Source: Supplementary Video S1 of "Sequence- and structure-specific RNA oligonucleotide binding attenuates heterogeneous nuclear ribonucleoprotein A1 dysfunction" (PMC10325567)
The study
The authors use an optogenetic system in cultured human HEK293T cells to control A1 self-association with blue light, and test whether added RNAs that bind A1 change its behaviour.

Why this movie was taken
It is the no-treatment condition (no RNA, no RNA transfection reagent), one of the references for the RNA-treated movies. Cells were transiently transfected with OptoA1: wild-type human A1 fused to the light-responsive protein Cry2PHR and to mCherry. The single greyscale channel is mCherry, so brightness reports OptoA1; untransfected cells are not marked. Live widefield fluorescence, 40x oil objective, 37°C. Cells received 465 nm blue light (10,000 lux) for 240 min, switched off for 30 s every 5 min for imaging. The file has 25 frames with a printed clock from 0 to 240 min, so about 10 min per frame if evenly spaced. One panel; scale bar 10 µm.

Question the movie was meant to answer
How do the distribution and brightness of OptoA1 within cells behave over 240 min of blue light without added RNA, and with what timing?

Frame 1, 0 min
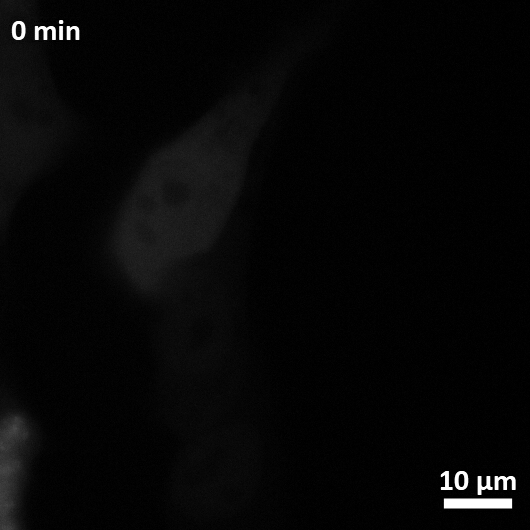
HnRNPA1 is a mainly nuclear RNA-binding protein that shuttles to the cytoplasm and helps control splicing and RNA metabolism. Its RRM domains bind RNA, while its disordered C-terminal low-complexity domain makes weak, multivalent contacts that can drive condensation and, in other work, fibril formation. In OptoA1, blue light excites Cry2PHR, which oligomerises and raises the local concentration of A1; in the same kind of cell kept dark for 180 min, OptoA1 formed no clusters [PMC7998649]. The experiment asks whether sustained clustering pushes A1 into assemblies, and when, with only the cell's own RNA to oppose or support it.

At the start OptoA1 is dispersed in the central cell: the mCherry signal is smooth through the cell body and into its tapering process, with no resolvable puncta. Rounded areas, the clearest about 4 µm across, hold less OptoA1 and are probably nucleoli, which would place the nucleus around them. Nuclear enrichment is weak here, perhaps because overexpressed fusion fills the cytoplasm and widefield blur hides the border. The faint cell farthest behind shows it better, its round nucleus brighter than the cytoplasm around it, in line with the mainly nuclear OptoA1 reported in the dark. Neighbours differ widely in expression, as expected after transient transfection: some are barely detectable, while one at the field's edge is about twice as bright and uneven, so it may already hold clustered protein or simply vary in thickness.

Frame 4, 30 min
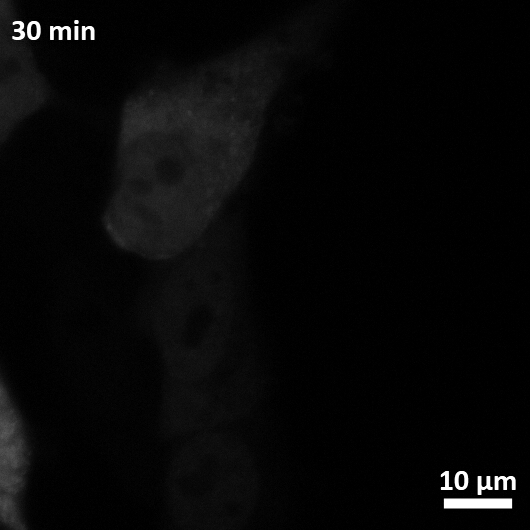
OptoA1 is starting to assemble in the cytoplasm of the central cell, while its nuclear pool stays smooth. The mCherry signal is still even at 10 min, turns slightly granular beside the nucleus by 20 min, and by 30 min includes a few sub-micrometre puncta near the cell margin and toward the process. The lag probably reflects small clusters growing until they are resolvable. It does not by itself point to A1's contacts: in earlier work OptoA1 reached half of its cytoplasmic clustering at 55 min, but the light-responsive tag without A1 also took 64 min, whereas A1's low-complexity domain without its RRMs took only 5 min [PMC7998649].

The nucleus now stands out as slightly dimmer than the cytoplasm, and the rounded low-signal areas lie inside it, which supports their being nucleoli. In other work, abundant nuclear RNA keeps hnRNPA1 and similar proteins soluble [PMC13332015], which could explain the smooth nucleus. Cytoplasmic signal has also risen, perhaps from continued synthesis or impaired import of clustered A1, although sharper focus and changing thickness contribute. The cell has broadened and drawn in its rear end; the bright rim there may be clustered protein or folded edge.

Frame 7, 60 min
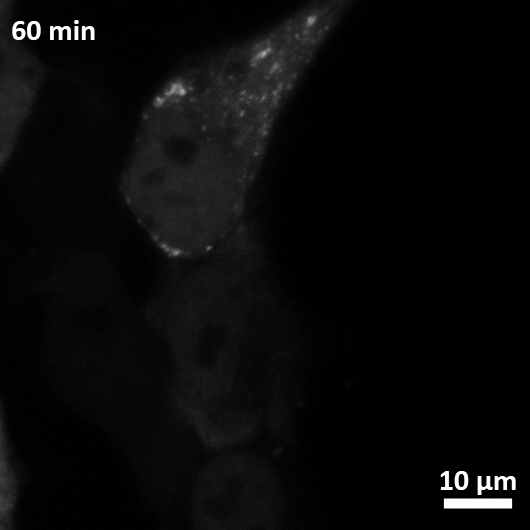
OptoA1 in the central cell's cytoplasm is passing from a dispersed to a clustered state. The cytoplasm is brighter and grainy at 40 min, breaks up into discrete puncta by 50 min, and by 60 min holds brighter puncta along the process plus a compact patch about 5 µm long beside the nucleus. Signal between puncta has stopped rising and is now about level with the nucleus, so the assemblies may be drawing on the soluble cytoplasmic pool, but clear depletion is not yet visible. The patch probably forms as smaller assemblies meet and stick. Its irregular outline suggests slow or incomplete fusion, although a crowd of unresolved droplets, or transport along microtubules, could look similar.

The nucleus stays smooth, so its pool still resists assembly, consistent with RNA buffering. The bright rear rim has resolved into puncta in the thin cytoplasm around the nucleus, which favours clustered protein over a folded edge. The much dimmer neighbour touching this cell's rear is also beginning: isolated faint puncta appear in its cytoplasm by 40–50 min, and by 60 min a brighter, grainy band follows its far edge. Its cytoplasm is then only about half as bright as the central cell's was when puncta appeared, so a simple concentration threshold shared by all cells fits poorly. The other dim cells are diffuse.

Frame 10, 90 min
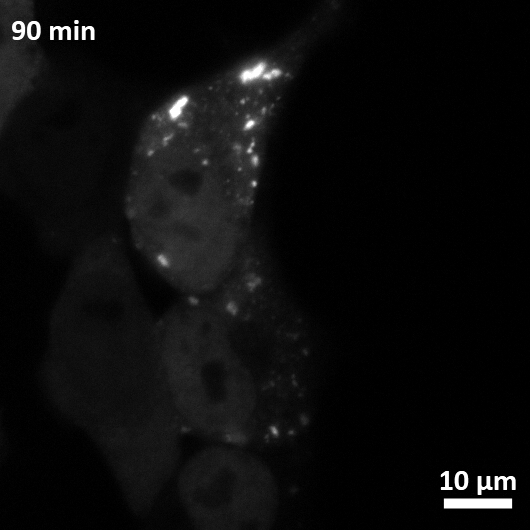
OptoA1 assemblies in the central cell are coarsening: many small puncta give way to fewer, larger, brighter bodies. The patch beside the nucleus tightens by 70 min into a dense body about 4 µm long, puncta at the base of the process gather into another cluster by 80 min, and the rear-rim puncta consolidate into one spot. Collision and sticking probably dominate, aided by recruitment of soluble OptoA1. The process thins and empties as the cell shifts, so retraction may also sweep puncta together. The large bodies stay elongated and angular through 90 min, favouring gel-like or solid material over freely flowing droplets, although shape alone cannot prove it.

The nuclear pool meanwhile brightens by about a third without clustering. Cytoplasm between the puncta does not follow and is now clearly darker than the nucleus, so newly made OptoA1 is probably either imported or taken up by assemblies.

The dim neighbour touching this cell's rear moves from sparse grains to many puncta along its edge by 70 min and larger ones by 90 min, leaving its cytoplasm darker than its smooth nucleus. Lower expression therefore delays assembly only modestly in this cell. The remaining dim neighbours are diffuse although they too are brightening.

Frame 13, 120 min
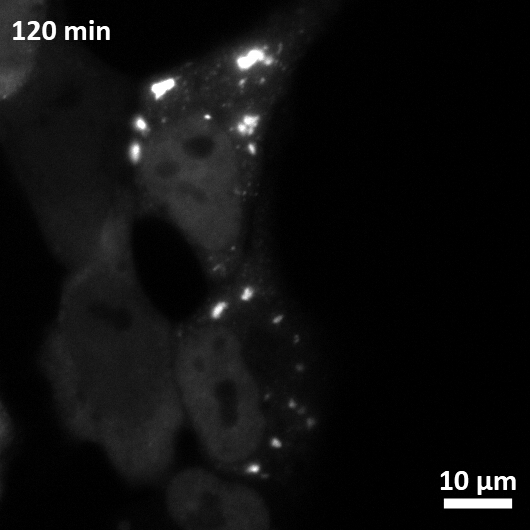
OptoA1 assemblies keep coarsening, now mostly by clustering without merging into smooth bodies. In the central cell, puncta scattered alongside the nucleus gather by 120 min into a lobed aggregate about 3 µm across whose parts remain distinct, and the largest body, at the base of the process, grows to about 5 µm long. The older body on the opposite flank turns as a unit but keeps its elongated, angular outline over 30 min, strengthening the gel- or solid-like reading; a liquid droplet that size would be expected to round up. Saturated signal hides how much protein these bodies are still recruiting.

The cell is also carrying its assemblies around. As its rear narrows and the gap to its neighbour widens, the rear-margin body brightens, then probably travels about 7 µm forward relative to the nucleus between 110 and 120 min, to sit beside another on the cell's flank. Retraction or motor transport could do this.

The rear neighbour repeats the sequence, its faint puncta giving way to fewer, brighter bodies. Both nuclei remain smooth while their signal creeps up. The dim cell across the gap brightens by roughly half but stays diffuse, probably through more expression or thickening.

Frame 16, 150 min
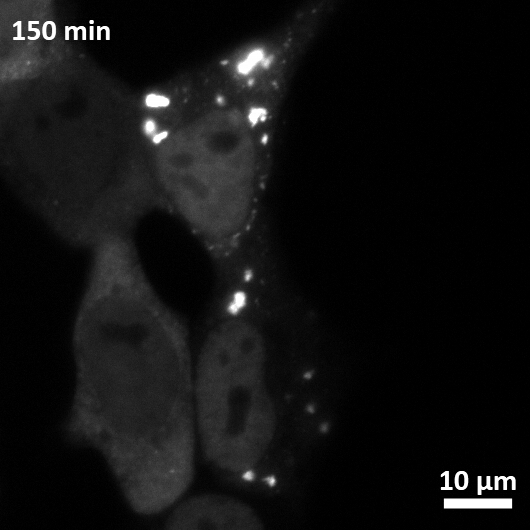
Assembly in the central cell has slowed to a late stage in which existing OptoA1 bodies mostly move, turn and touch. The body at the base of the process gains its last clear area by 150 min. The two smaller bodies on the cell's flank touch by 150 min yet stay distinct; one is blurred while the other is sharp, so they may lie at different depths. The older elongated body beside them rotates without rounding, and the lobed aggregate tightens only slightly, which fits slowly relaxing material better than fluid droplets. Fine puncta now line the thin cytoplasm behind the nucleus, so small assemblies still form or persist, perhaps fed by newly made OptoA1, though focus may help reveal them.

The rear neighbour shows coarsening by contact directly: two bodies beside its nucleus meet at 130 min and form one compact but still lobed body by 140 min, while its scattered puncta become fewer. Both nuclei remain smooth. The central one is now about twice as bright as at the start, so a rising pool is still not clustering there.

The dim cell across the gap is brightening, and its cytoplasm now clearly exceeds its nucleus, with a few faint grains. That cytoplasm is already brighter than the central cell's was when puncta first appeared, so amount alone does not set the onset, although narrowing could also thicken the cell.

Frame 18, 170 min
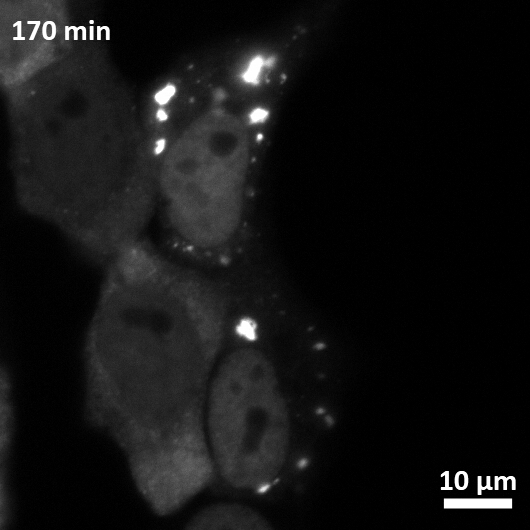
OptoA1 assemblies keep consolidating, but contact does not always bind them. The two flank bodies that touched at 150 min are nearly 5 µm apart, centre to centre, by 160 min and stay so at 170 min, while the upper one has moved up against the elongated body. They had probably lain at different depths, or attached too weakly to resist cell movement. Elsewhere contacts hold. The lobed aggregate beside the central nucleus tightens into a denser body, and the fine puncta behind that nucleus become fewer and larger. In the rear neighbour, the two-lobed body compacts by 170 min into one irregular mass about 3 µm across, probably absorbing the smaller punctum that approached it and is no longer seen separately; its area grows by about a third. Slow relaxation of gel-like material would fit.

The gap closes between 160 and 170 min as the dim cell spreads into it. That cell remains largely diffuse with only faint grains. Both clustered cells' nuclei stay smooth while brightening further. The central nucleus is also narrower than earlier, so compaction or thickening may add to any import of new protein.

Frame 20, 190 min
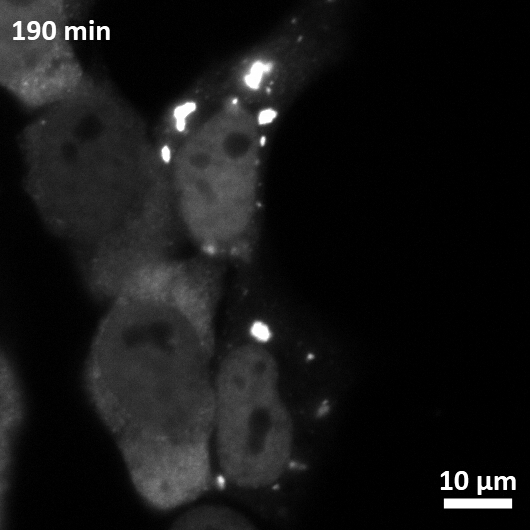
OptoA1 assemblies are joining again, and the two clustered cells show different degrees of relaxation. On the central cell's flank, the elongated body meets the smaller one beside it by 180 min. The pair forms a bent body that is still not rounded at 190 min, while the third body turns nearby without joining. The joined body covers about the same area as the two together, which fits sticking with slow or arrested fusion, although overlap in depth remains possible. In the rear neighbour, the irregular mass smooths into a compact, nearly oval body about 3 µm across. This probably reflects slow internal rearrangement, so its material may be viscous rather than fully solid, though a turn or focus change could also smooth its outline.

Fine puncta behind the central nucleus gather into a few clumps as the cell's rear draws in around it, probably helping sweep them together. Both nuclei remain smooth, and both are still brightening. The dim cell beside the rear neighbour has brighter, grainier cytoplasm, as does the cell at the field's edge, but neither has large bodies, so clustering remains strongly cell-dependent.

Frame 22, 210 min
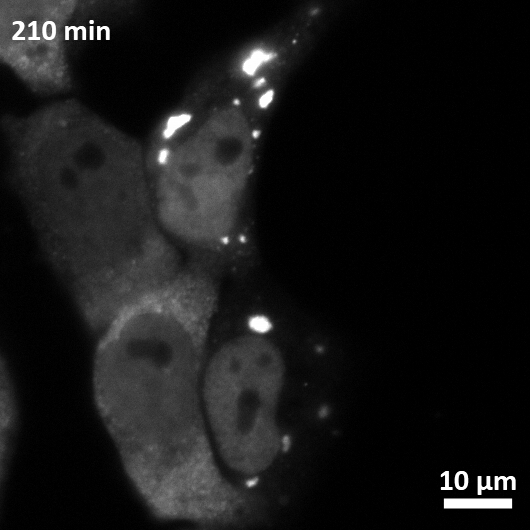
The OptoA1 assemblies are now stable enough to be carried and reshaped as the cells move, and little new assembly is visible. On the central cell's flank, the joined pair straightens from a bent form at 190 min into a single body about 5 µm long. It stays one piece through 210 min, which supports real attachment over overlap in depth, but it does not round up. The third body comes almost into contact by 200 min yet remains separate at 210 min. The clumps behind the nucleus resolve into two compact puncta, probably by further local gathering, though focus may sharpen them.

The rear neighbour's oval body now lies with its long axis across the cell, just above its shifting nucleus. It has turned or been deformed and has not become rounder, so my viscous reading of its smoothing at 190 min is weaker.

Both nuclei change shape but stay smooth. The dim cells have no large bodies; the one beside the rear neighbour is finely grained and now has a brighter cap of cytoplasm along its nucleus, which could be thicker cytoplasm or small unresolved clusters.

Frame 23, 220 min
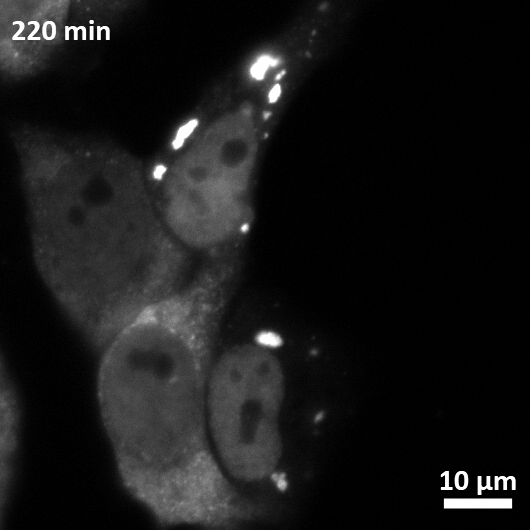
OptoA1 clustering in the rear neighbour is still proceeding by gathering of existing assemblies. The two small bodies near the far end of its nucleus are replaced by one lobed cluster about 2 µm across, probably because they met and stuck without fusing, though one may have left focus. Its large oval body has become longer and narrower, which speaks further against relaxation toward a droplet; turning or deformation in moving cytoplasm is more likely.

In the central cell, the joined pair remains one rod-like body about 5 µm long, while the third body drifts farther from it, so proximity alone does not ensure joining. Only one of the two puncta behind the nucleus is now visible, close to the nuclear edge; merger or defocus could explain this.

The dim cell beside the rear neighbour shows coarser grains, especially where its cytoplasm reaches toward the central cell. This may be early clustering, but sharper focus is also possible. Nuclear OptoA1 stays smooth.

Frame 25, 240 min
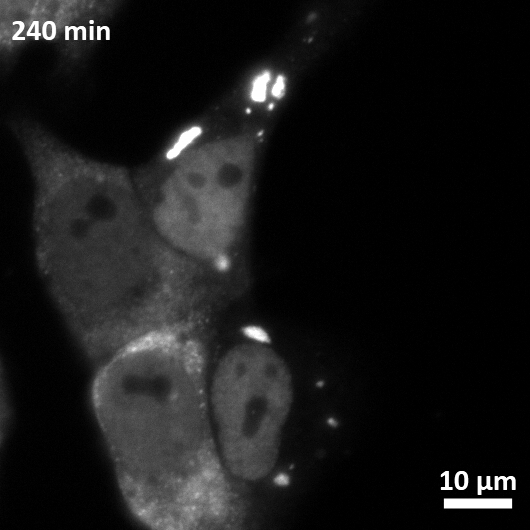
OptoA1 is still assembling at 240 min by joining existing bodies, not by forming many new ones. On the central cell's flank, the third body closes on the rod by 230 min, and by 240 min they form one continuous rod about 6.5 µm long, with about the area of the two together. Their earlier separation was therefore a delay, not a lasting failure to join, although only this last frame shows them united. The thin, unrounded rod favours gel-like or solid material, perhaps aligned by the narrow cytoplasm beside the nucleus. Near the process, smaller pieces gather by 230 min into a second body that ends close beside the large one, still distinct.

In the rear neighbour, the lobed cluster compacts while the large body becomes tapered and angular, so relaxation remains limited. Both nuclei stay smooth even though their signal is now about four times its starting value in the central cell and seven times in the neighbour. Four hours of light have thus produced large assemblies only in the cytoplasm.

The dim cell beside the neighbour has a bright, grainy cap about 7 µm long around its nucleus and fine puncta along its border, probably early clustering, but no large compact bodies. A small bright streak also persists beside its nucleolus; this may be a nuclear body or cytoplasm in a nuclear fold. The other dim cell, on the central cell's flank, gains fine puncta along its margin.

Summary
Blue light makes the Cry2PHR part of OptoA1 oligomerise, concentrating A1 so that its RNA-binding and low-complexity regions can make multivalent contacts. At 0 min OptoA1 is dispersed through the central cell. Its cytoplasm turns granular by 20 min, shows puncta by 30 min and breaks into discrete assemblies by 50–60 min. From 70 min the assemblies coarsen into fewer, brighter bodies, mainly by meeting and sticking. The rear neighbour follows closely, with sparse puncta by 40–50 min and many by 70 min. After about 150 min, existing bodies mostly move, turn, separate or join, ending with a rod about 6.5 µm long at 240 min. The large bodies rarely round up, which suggests gel-like or solid material. Both nuclei stay smooth with dim nucleoli while their signal climbs several-fold, possibly because nuclear RNA buffers A1. Other neighbours brighten and become grainy, with late fine puncta but no large bodies.

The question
The movie answers the question partly. Without added RNA, OptoA1 passes from dispersed to clustered in the cytoplasm of two cells: from 20–60 min in the central cell and 40–90 min in its rear neighbour. This fits the 55 min half-maximum reported earlier for OptoA1 [PMC7998649]. The bodies grow until about 150 min and persist to 240 min, the cytoplasm between them stays low, and the nuclei brighten but remain diffuse. The frames at 0, 30, 60, 90, 150 and 240 min show this best. Timing is limited to about 10 min, few cells are visible, and saturation, focus changes and continuing expression prevent reliable measurement of amount. No dark control, recovery or RNA-treated cell appears here, so light dependence, reversibility and RNA effects cannot be judged from this movie.

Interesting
First, brightness does not predict clustering. The rear neighbour forms puncta with about half the cytoplasmic signal the central cell had at onset. The dim cell beside it reaches two to three times that onset signal by 210–240 min, yet has only grains and fine puncta. A shared concentration threshold therefore fits poorly; cell state, RNA, cleaved fusion protein or the time needed to coarsen could matter. Confidence is moderate, because thickness varies. Calibrated confocal imaging of many cells, with immunoblots for cleavage, would test it.

Second, the nuclear pool rises about fourfold in the central cell and sevenfold in its neighbour without forming visible clusters, while the cytoplasm between bodies stays low. The central nucleus also narrows, so compaction contributes there; the neighbour's nucleus keeps brightening late without clearly shrinking. Continued synthesis and import are likely. In earlier work full-length OptoA1 also clustered only in the cytoplasm, whereas the low-complexity domain without RRMs formed nuclear clusters [PMC7998649], which supports RNA binding as the restraint. Nuclear RNA depletion would test it.

Third, bodies join into an unrounded rod beside the nucleus. This could mean arrested fusion, fibrillar order or shaping by tight space. Confidence is moderate for slow relaxation and low for fibrils. Earlier work argues against fully irreversible material, at least after 120 min of light: about two thirds of OptoA1 clustering then reversed in the dark, and clusters colocalised with stress-granule markers [PMC7998649]. FRAP, light withdrawal after 240 min, stress-granule markers and correlative electron microscopy would discriminate.

